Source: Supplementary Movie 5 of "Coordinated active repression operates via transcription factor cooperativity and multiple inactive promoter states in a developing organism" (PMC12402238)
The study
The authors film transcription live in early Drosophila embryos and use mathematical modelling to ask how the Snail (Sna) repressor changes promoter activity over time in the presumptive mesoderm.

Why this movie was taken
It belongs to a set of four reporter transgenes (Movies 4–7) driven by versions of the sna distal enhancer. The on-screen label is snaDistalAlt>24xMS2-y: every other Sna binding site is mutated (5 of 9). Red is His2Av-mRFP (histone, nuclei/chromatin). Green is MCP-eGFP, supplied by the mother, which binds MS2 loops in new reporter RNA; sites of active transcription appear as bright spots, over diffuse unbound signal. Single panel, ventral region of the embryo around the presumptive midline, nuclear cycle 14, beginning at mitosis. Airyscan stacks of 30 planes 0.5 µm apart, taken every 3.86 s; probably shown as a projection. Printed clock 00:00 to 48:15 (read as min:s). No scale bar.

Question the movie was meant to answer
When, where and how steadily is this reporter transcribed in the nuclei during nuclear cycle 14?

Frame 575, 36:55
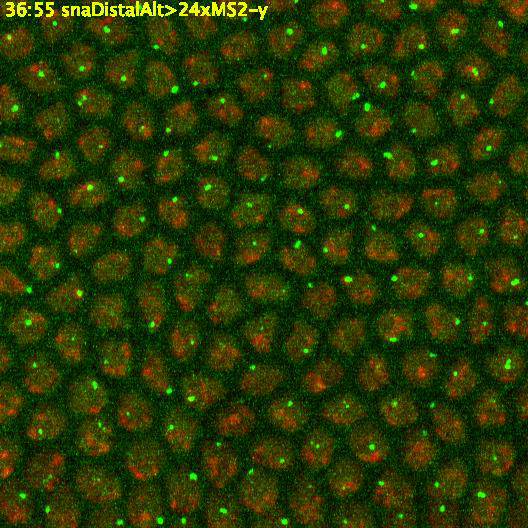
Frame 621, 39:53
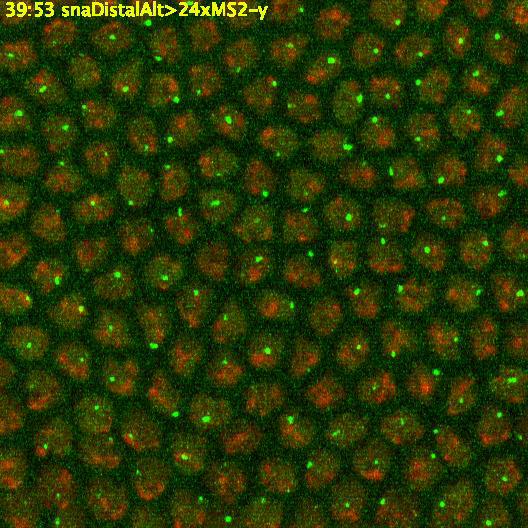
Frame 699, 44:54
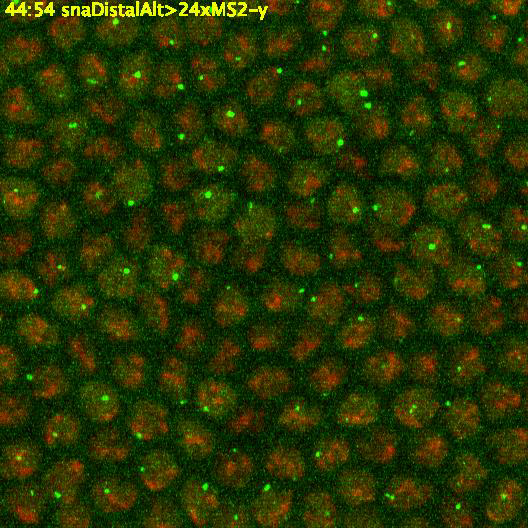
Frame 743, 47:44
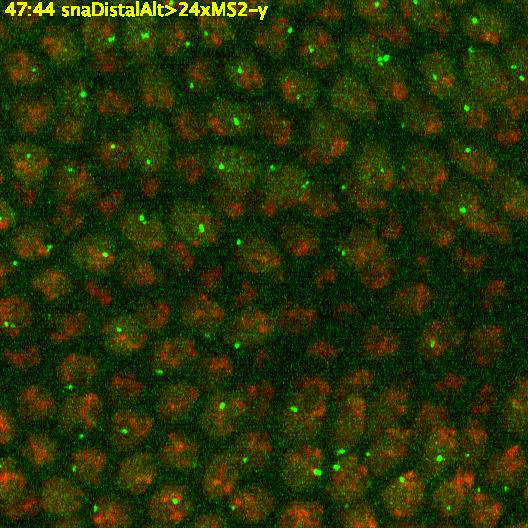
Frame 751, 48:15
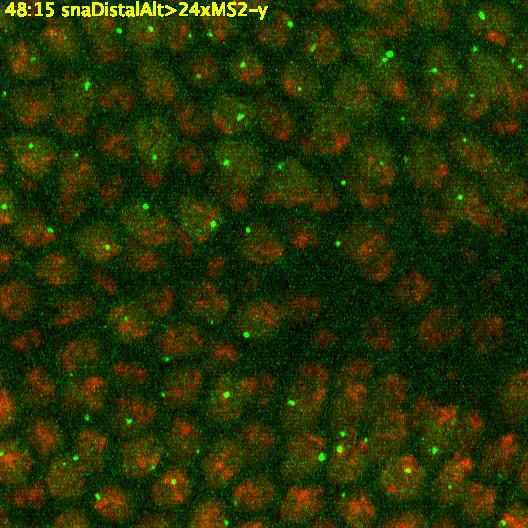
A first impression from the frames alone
Dense His2Av patches end up facing the future furrow on both flanks, after an opposite bias near one edge. Seen in frames and tracked in the summary: at 48:15 the dense His2Av patches sit on the band-facing side of nuclei on both flanks, while near one edge at 39:53 they lay on the outer side. Established: pericentromeric chromatin lies apically at this stage (Rabl-like order), so its offset in projection reports nuclear tilt. Inference: nuclei tilt with their cells as the flanks converge, so chromatin polarity could serve as a label-free tilt sensor that works before a cleft is visible. I am less sure that this is true rotation rather than a changing depth window.

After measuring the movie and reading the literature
Nuclei lean toward the furrow during gastrulation
As the fly embryo's belly furrow forms, the dense patches of DNA in nuclei beside it come to lie on the furrow-facing side in all six embryos filmed, most simply because the nuclei tip over with their cells.

What is missing comes first. These are projections with no membranes, no centromere marker and no embryo lacking a furrow, so rotation of nuclei and its cause are inferred.

Cycle-14 fly nuclei carry pericentromeric heterochromatin at the apical end (PMC8116211). Seen from outside, dense patches should sit centrally in an upright nucleus and off-centre in a leaning one. The first reader saw them end up facing the future furrow.

That is confirmed. In the main movie the flank nuclei show no bias at frames 401-473, an outward bias around frame 545 and an inward bias by frame 737 (+0.088 of a radius, CI +0.054 to +0.126). At frame 741, 53 of 74 flank nuclei point inward, on both flanks. Among tracked nuclei, 22 of 24 in the lower flank and 24 of 33 in the upper moved inward. Permutation, image flip, channel shift and clean-mask tests leave the result standing.

The inward phase repeats in all six embryos: 305 of 404 flank nuclei in one late frame per movie, with Movie 2 sampling nearly one flank. It appears with every reporter filmed. Longer movies show nuclei lying flat with bright caps toward the cleft.

The simplest cause is that cells beside the furrow tip their apices toward it, which has been described from cell outlines (PMC8896829). Two attempts to prove tilt independently were inconclusive: nuclei did not become clearly more elongated across the furrow in the main movie, and alignment between patch offset and nuclear long axis rose in four movies, was flat in one and fell in one. I therefore put nuclear tilt at about 80%.

The earlier outward phase is weaker than first stated. In the main movie it belongs to the lower flank (7 of 41 inward, against 28 of 47 in the upper). By single-frame counts it is significant in only two of six movies (Movies 1 and 6), and it is centred away from the later cleft in the five tested. Embryo curvature and roll suit it best; a small real lean is possible. Roll is also suggested by central nuclei, 11 of 12 of which shifted the same way.

As a sensor, the offset changes minutes before the band darkens, but together with ordinary tissue convergence in five of six movies, and about a quarter of late nuclei point the wrong way.

The source paper does not report it in the text passages, six figures or supplementary page examined. It is an expected combination of two known facts, with a modest possible use for nuclei-only movies.

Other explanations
1. Changing depth window or projection alone (about 12%). For: 15 um stack, nuclei sink, elongation and axis-alignment tests inconclusive. Against: opposite signs on the flanks, tracked reversal, flat-lying nuclei with capped ends in longer movies.
2. Channel shift or whole-embryo roll as cause of the late pattern (under 3%). For: 11/12 tracked central nuclei shift the same way in the main movie, so roll or off-centre midline adds to it. Against: opposite signs on the flanks in 6/6 (Movie 2 weakly sampled), shift at most 0.5 px.
3. Segmentation or overlap artefact (under 5%). For: late masks fuse. Against: clean masks give 35/49 in the main movie and inward means of +0.052 to +0.185 in the others; flip-invariant.
4. Nuclei or chromatin turning independently of the cells (about 5%). Not excluded without membranes.
5. Early outward lean as a real pre-furrow movement (about 20%). For: coincides with slight outward strain in the main movie (+0.005 to +0.008 per min, f521-617). Against: significant in few movies, one-sided, off the cleft.

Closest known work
Nearest: PMC8896829 (opened, passages): before stimulation in their experiment 'the flanking cells and the side constricting cells were all tilted, with their apical side bending toward the ventral midline'. Same tissue, stage and direction; it describes cell shape, not chromatin.
PMC8116211 (opened, passages): pericentromeric heterochromatin is apical and DAPI-dense at zygotic genome activation; no gastrulation.
PMC9081377 (opened, passages): flanking ectoderm aids invagination; no nuclear tilt in passages seen.
PMC7054018 (opened, passages): review; no nuclear tilt in passages seen.
PMC4846315, PMC9187723: search hits only, not opened.
Left as new: reading that tilt from the offset of histone-dense chromatin in projections, with its time course. Not found in seven title-and-abstract searches, which is a limited search.

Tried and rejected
Earlier warning than tissue flow: not found in 5/6 movies. Early outward bias centred on the future furrow: no, and not significant by counts in 4/6 movies. DV elongation and long-axis alignment as independent proof of tilt: inconclusive, with Movie 4 against. Channel shift, image flip and random reassignment of vectors rejected as causes; fused masks rejected. Failed scripts: a check (no output) and a check (syntax error), rerun as 14, 16, 17 and 40.

